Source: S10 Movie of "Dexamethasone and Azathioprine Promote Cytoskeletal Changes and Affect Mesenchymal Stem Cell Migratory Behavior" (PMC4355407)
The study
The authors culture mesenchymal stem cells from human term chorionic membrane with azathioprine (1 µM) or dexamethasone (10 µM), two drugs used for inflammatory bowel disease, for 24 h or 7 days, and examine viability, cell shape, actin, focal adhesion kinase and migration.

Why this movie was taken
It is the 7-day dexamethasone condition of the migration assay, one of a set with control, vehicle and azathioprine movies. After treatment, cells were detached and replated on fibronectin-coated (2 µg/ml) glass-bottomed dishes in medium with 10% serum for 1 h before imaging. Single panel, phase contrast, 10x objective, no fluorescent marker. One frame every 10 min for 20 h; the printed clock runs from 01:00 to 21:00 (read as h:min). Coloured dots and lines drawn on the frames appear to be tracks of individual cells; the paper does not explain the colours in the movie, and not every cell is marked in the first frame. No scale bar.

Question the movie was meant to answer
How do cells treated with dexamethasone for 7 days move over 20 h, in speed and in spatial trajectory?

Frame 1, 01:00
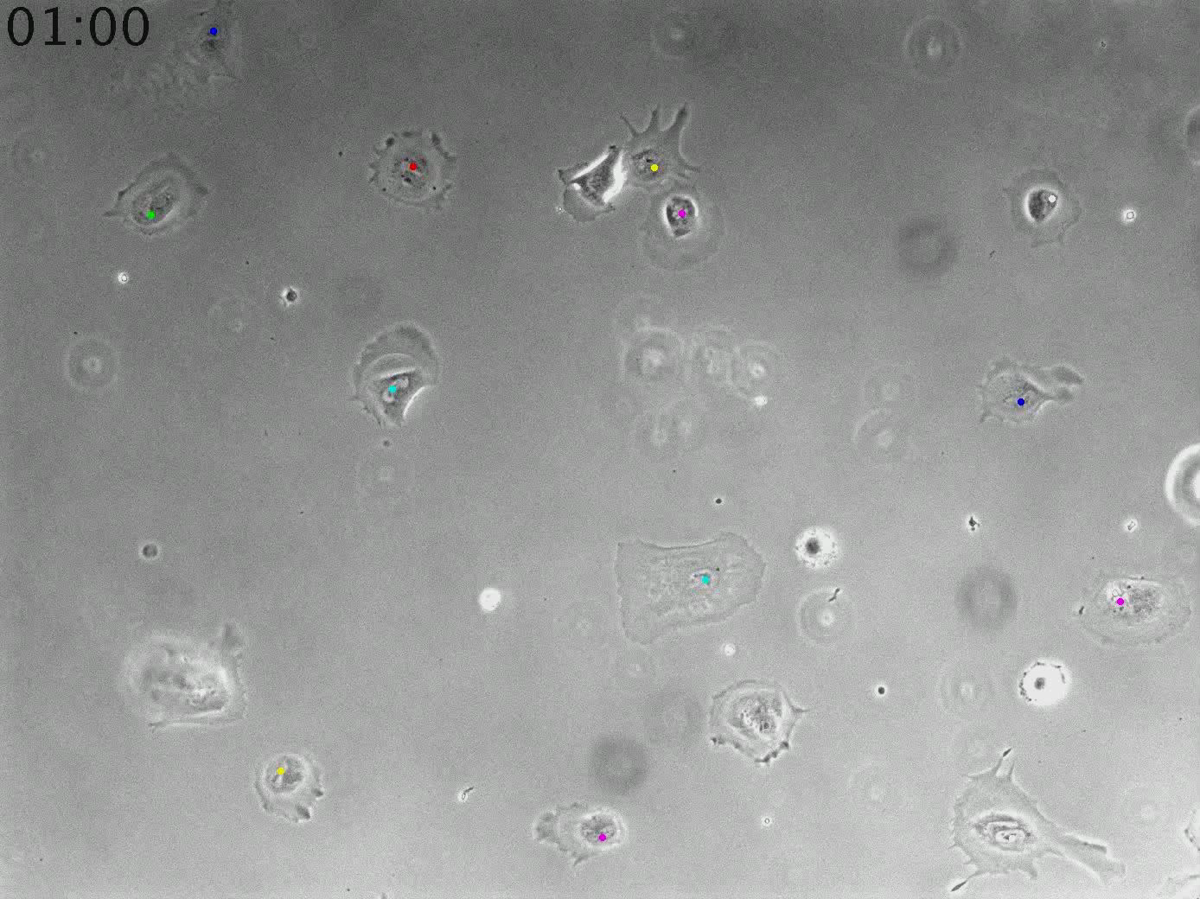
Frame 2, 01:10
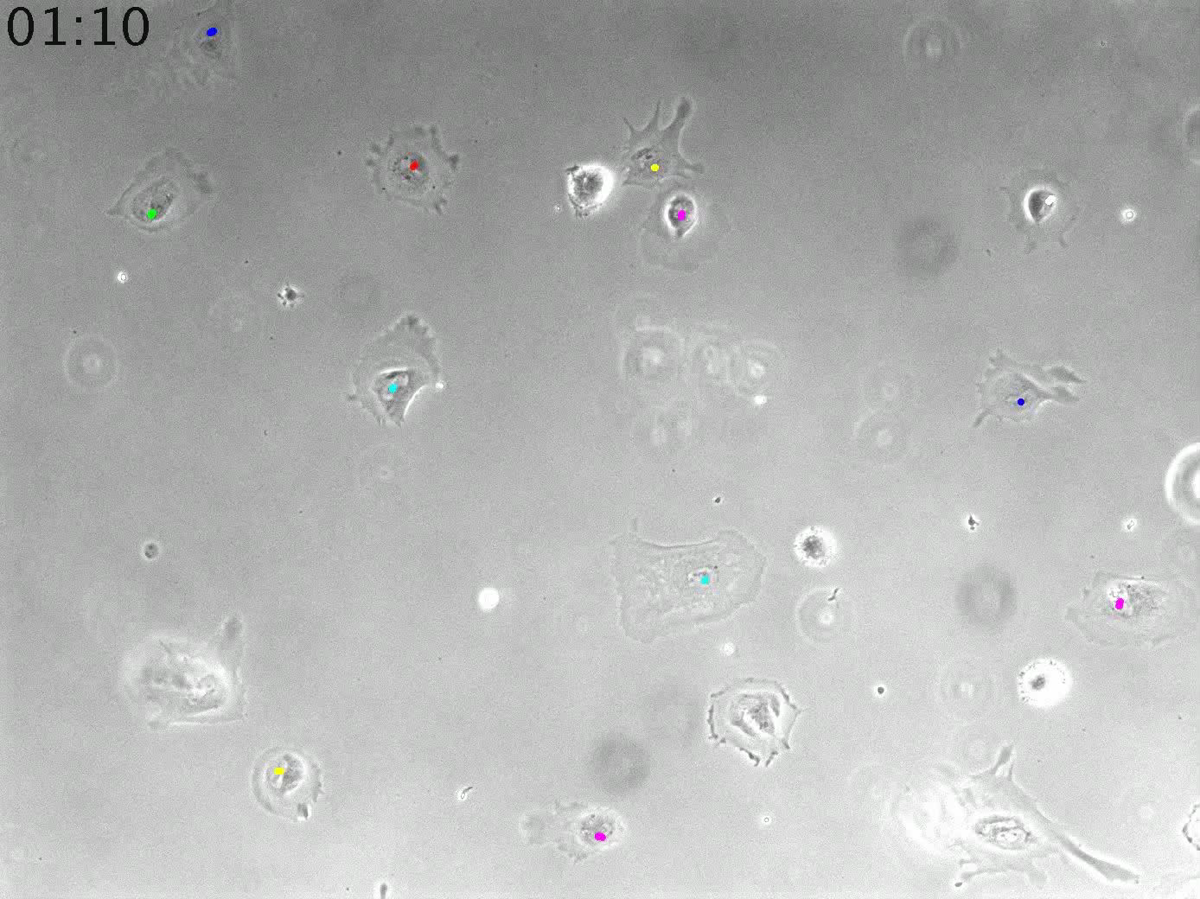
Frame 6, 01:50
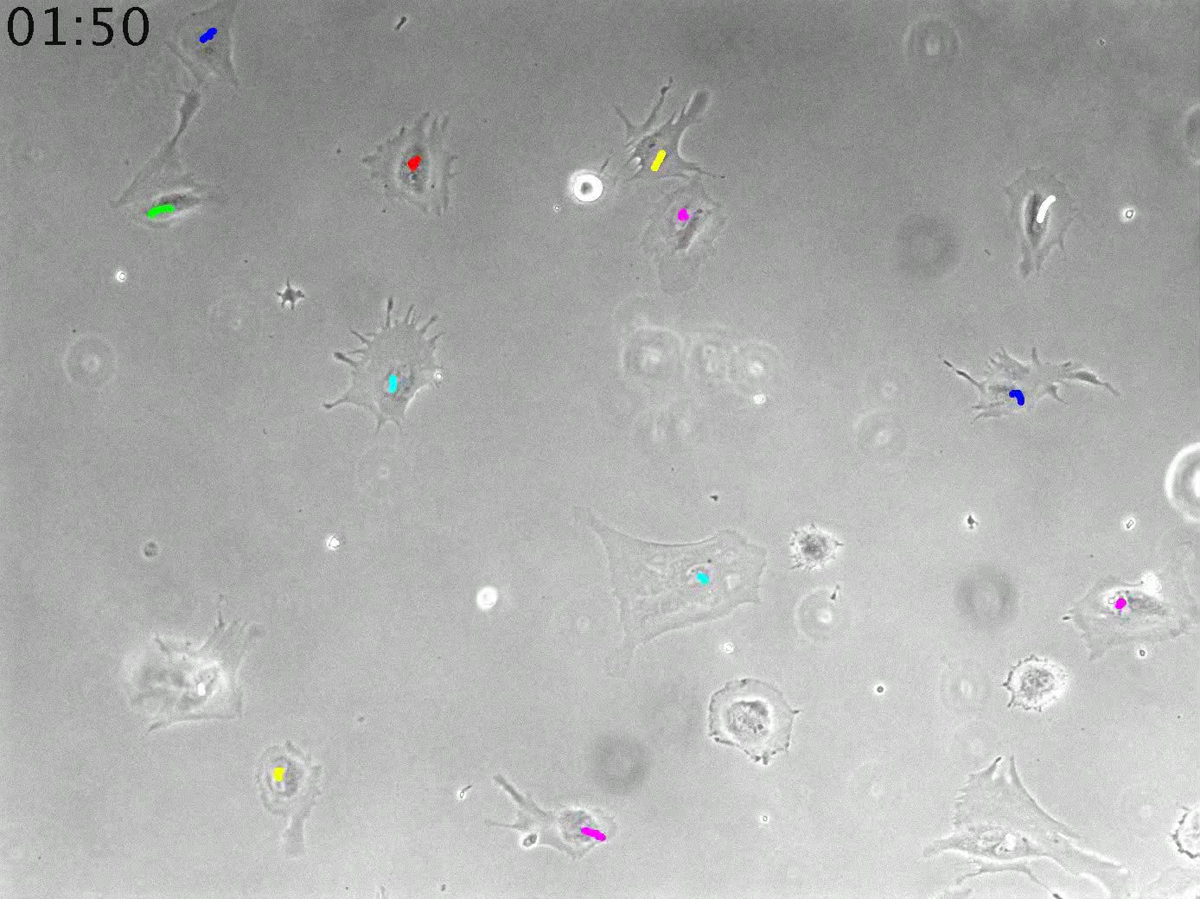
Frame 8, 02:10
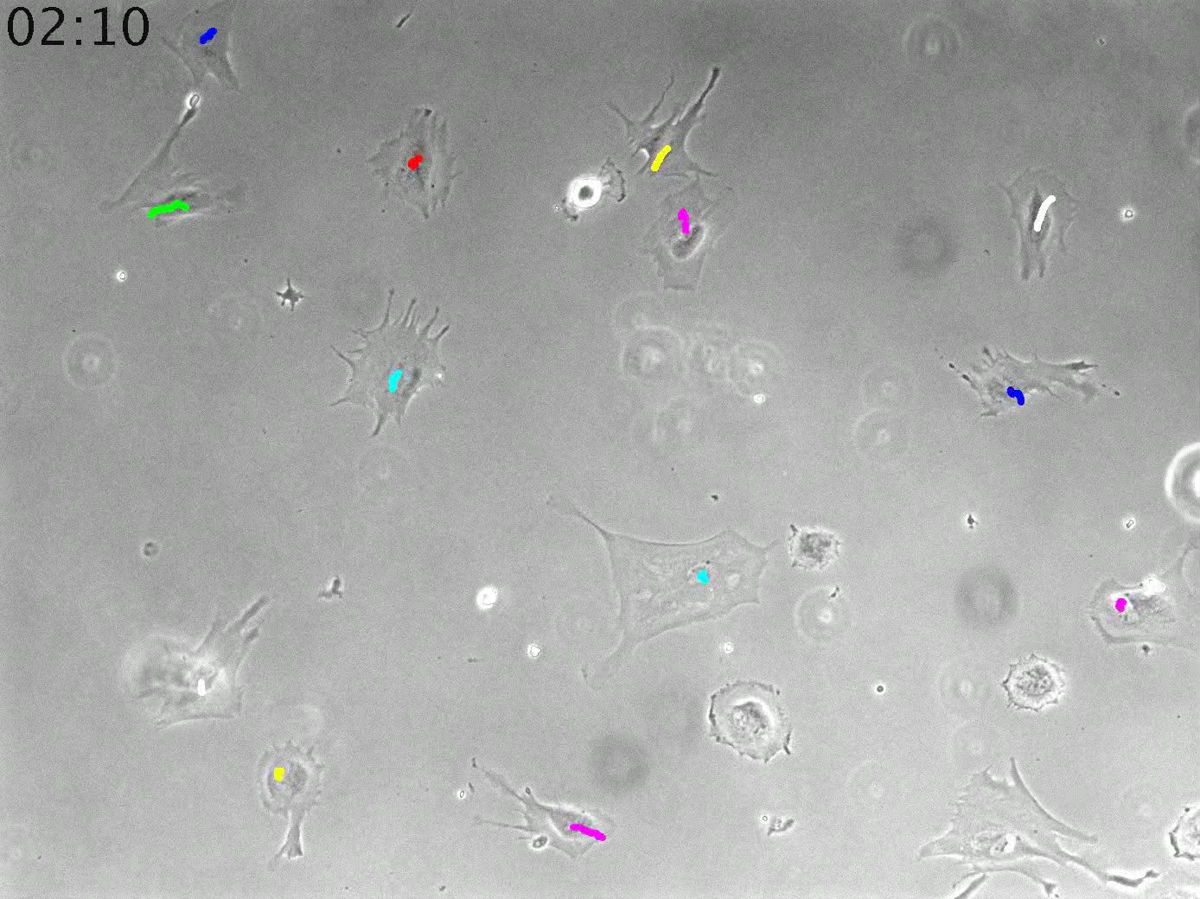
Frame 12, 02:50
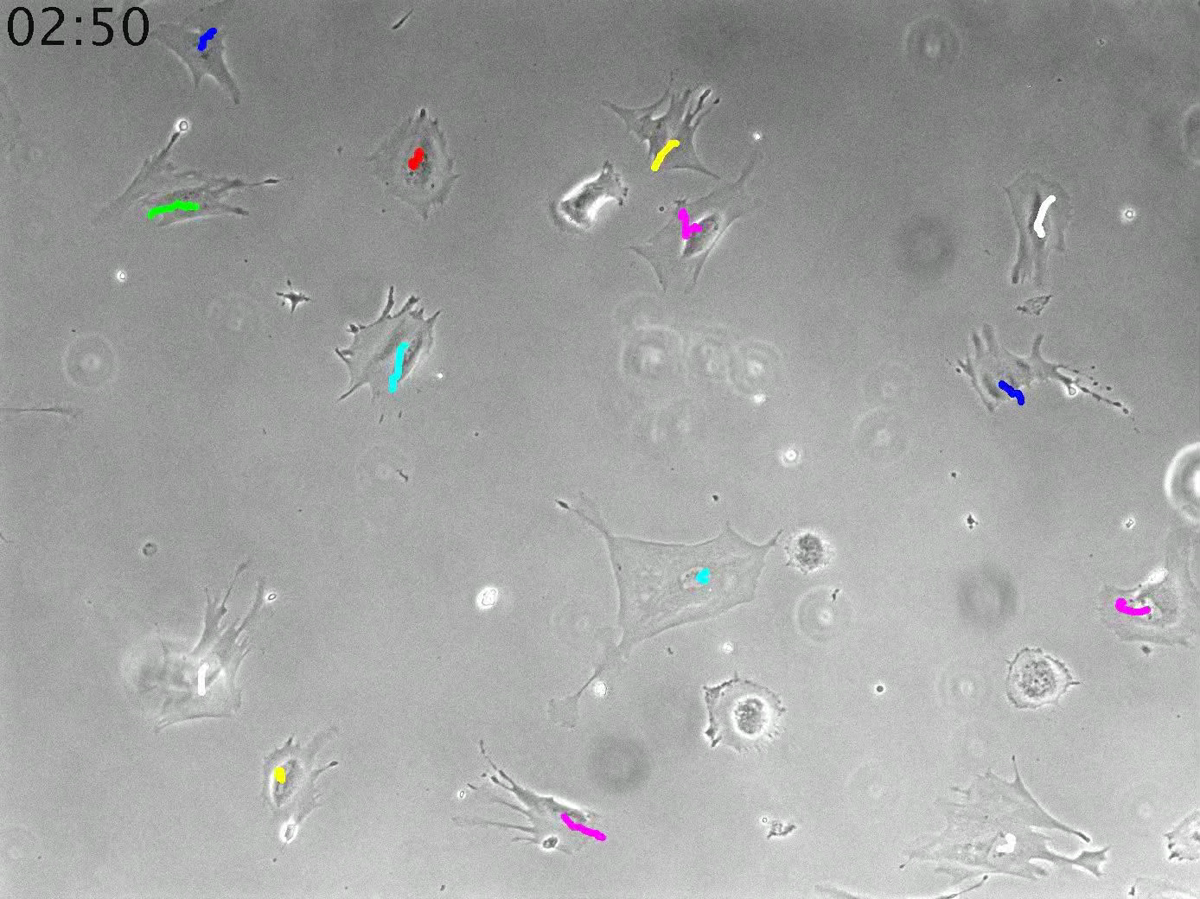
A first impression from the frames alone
A body much smaller than a cell grips, puts out arms, then collapses within about 30 minutes. Seen: a compact body about one third of a spread cell's width develops short spikes by 01:10-01:50 and a four-armed cross by 03:30-03:50. It is round and phase-bright at 04:20, then becomes a small dark remnant that stays in place. The notes miss it. Crystals and passive debris do not normally extend arms and round up. Known: anucleate cell fragments can adhere, protrude and contract for hours. Inference: this may be a cytoplast or fragment torn off at detachment, running adhesion and contraction without a nucleus until its energy or adhesion fails. A small dying nucleated cell is the main alternative. If such fragments are common, the replating step creates autonomous pieces that automated tracking could count as cells.

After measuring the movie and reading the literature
A tiny cell-like body spreads, contracts and bursts
In one of six movies of replated human stem cells, a single untracked body with roughly a tenth of a rounded cell's volume gripped the dish, held out arms for three hours, snapped back into a ball, stayed bright for almost four hours and then seemed to burst; whether it had a nucleus was not tested, so it may be a cell fragment or a very small dying cell.

Whether this body has a nucleus, where it came from and how it dies could not be tested: there is no DNA or death marker, and it is already isolated at the first frame. What follows is one body in one of six movies.

It behaves like a living, adhesive piece of cell far smaller than its neighbours. At 01:00 it is a compact core with small spikes; arms appear by 01:10, and by 02:30-03:30 it is a four-armed cross. Its longest span rises from 11 px to about 23-34 px. Between 04:10 and 04:30 it retracts, leaving arm tips behind: main dark area falls 117, 28, 8 px on successive frames, with drift under 0.5 px. A debris particle shows no such change.

The first reader's timing needs correcting. The rounded body stays bright and keeps changing shape for about 3.7 h. Refractility is lost only at 08:10-08:20, leaving a dark granule with a clear ghost. Membrane rupture is an inference from phase contrast.

For an anucleate fragment: its bright footprint is 18.7 px, against 37-46 px for three rounded cells, roughly 7-13% of the volume. When armed, its thickest part is 7-8 px, against about 25 px for neighbouring nuclear regions by eye. A lobe of another cell, far from its nucleus, spreads and rounds on a thread.

Against it: that lobe went back towards its parent, so release of such a body was never seen. A shed strand in S8 shrank to a dot without a bright phase. The core was 9-11 px thick at 01:30-01:50, room for a small nucleus. A second body here, with no arm phase seen, leaves the same granule and ghost, and the order of events fits apoptosis with secondary necrosis. I therefore put the fragment at about 50% and a small dying nucleated cell at about 42%.

No full repeat appeared in 0 of 5 other movies, screened mainly for bodies present early. Two (S6 vehicle, S8 azathioprine) hold small bodies that change arm or spindle shape, so a dexamethasone effect is not supported.

The source paper's Fig 7 plots only tracks and speed; Fig 3, S2 Fig and the passages read do not mention such bodies. The body is untracked, so no distortion of the data is shown. Nearest known: deliberately made cytoplasts re-spread on fibronectin after trypsin. What is left as new is one unlabelled, spontaneous case followed to its end.

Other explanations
1) Small nucleated cell dying (small MSC or contaminating placental/blood cell), about 42%. For: retraction, rounding, bright phase, loss of refractility is the classic order of apoptosis then secondary necrosis (established knowledge); a second body (1027,606) settles at f13, dark with small knobs, is bright by f18-f20 and leaves the same dark granule plus ghost from about f28; the granule could be a condensed nucleus. Against: very small volume and thin armed centre. 2) Apoptotic body from a cell that died earlier, about 5%: against, three hours of arm growth and grip. 3) Crystal, debris or focus artefact, under 3%: shape changes while a debris control stays constant and drift is small. 4) Dexamethasone effect: not supported; 1 event only, and partly similar bodies in S6 vehicle and S8 azathioprine.

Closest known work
Nearest: PMC7500557 (opened by keyword): cells enucleated by drug plus centrifugation, trypsinised and reseeded on fibronectin-coated glass; cytoplasts fully spread within 3-5 h. Same: nucleus-free cytoplasm re-adheres and spreads on fibronectin after trypsin. Differs: deliberate enucleation, DNA-dye check, no fate to lysis in the passages read. Left as new: one unlabelled case, in a routine MSC replating, of the whole course from spreading to loss of refractility. PMC4552846 (opened by keyword): anucleate fragments cut from Dictyostelium and human leukocytes bleb; minutes-scale, no lysis course. PMC12341899 (opened by keyword): 200 enucleated Amoeba proteus migrate; different organism. PMC11473597 (abstract only): migrasomes on retraction fibres, much smaller. PMC5206284 (abstract only): model of lamellipodial fragments. Recalled leads not tested: keratocyte fragments, microplasts, apoptosis of cytoplasts.

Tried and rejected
Drift or refocus as cause of the collapse (under 0.5 px f20-f22). Debris/crystal (control particle constant). Reader's collapse to remnant in 30 min (bright phase 3.7 h). The threaded lobe as a directly seen fragment release: rejected, it goes back towards the cell by f50. Drug specificity. Tracking error: the body carries no track mark, so nothing shows it was counted. The screen finds the body itself but also many parts of large cells, so its counts are not used as frequencies. S8 (256,430) rejected as a repeat: a bright cluster turns into a small flat cross that barely changes. A first shape script failed and was replaced. Micrometre sizes not given: no scale bar.

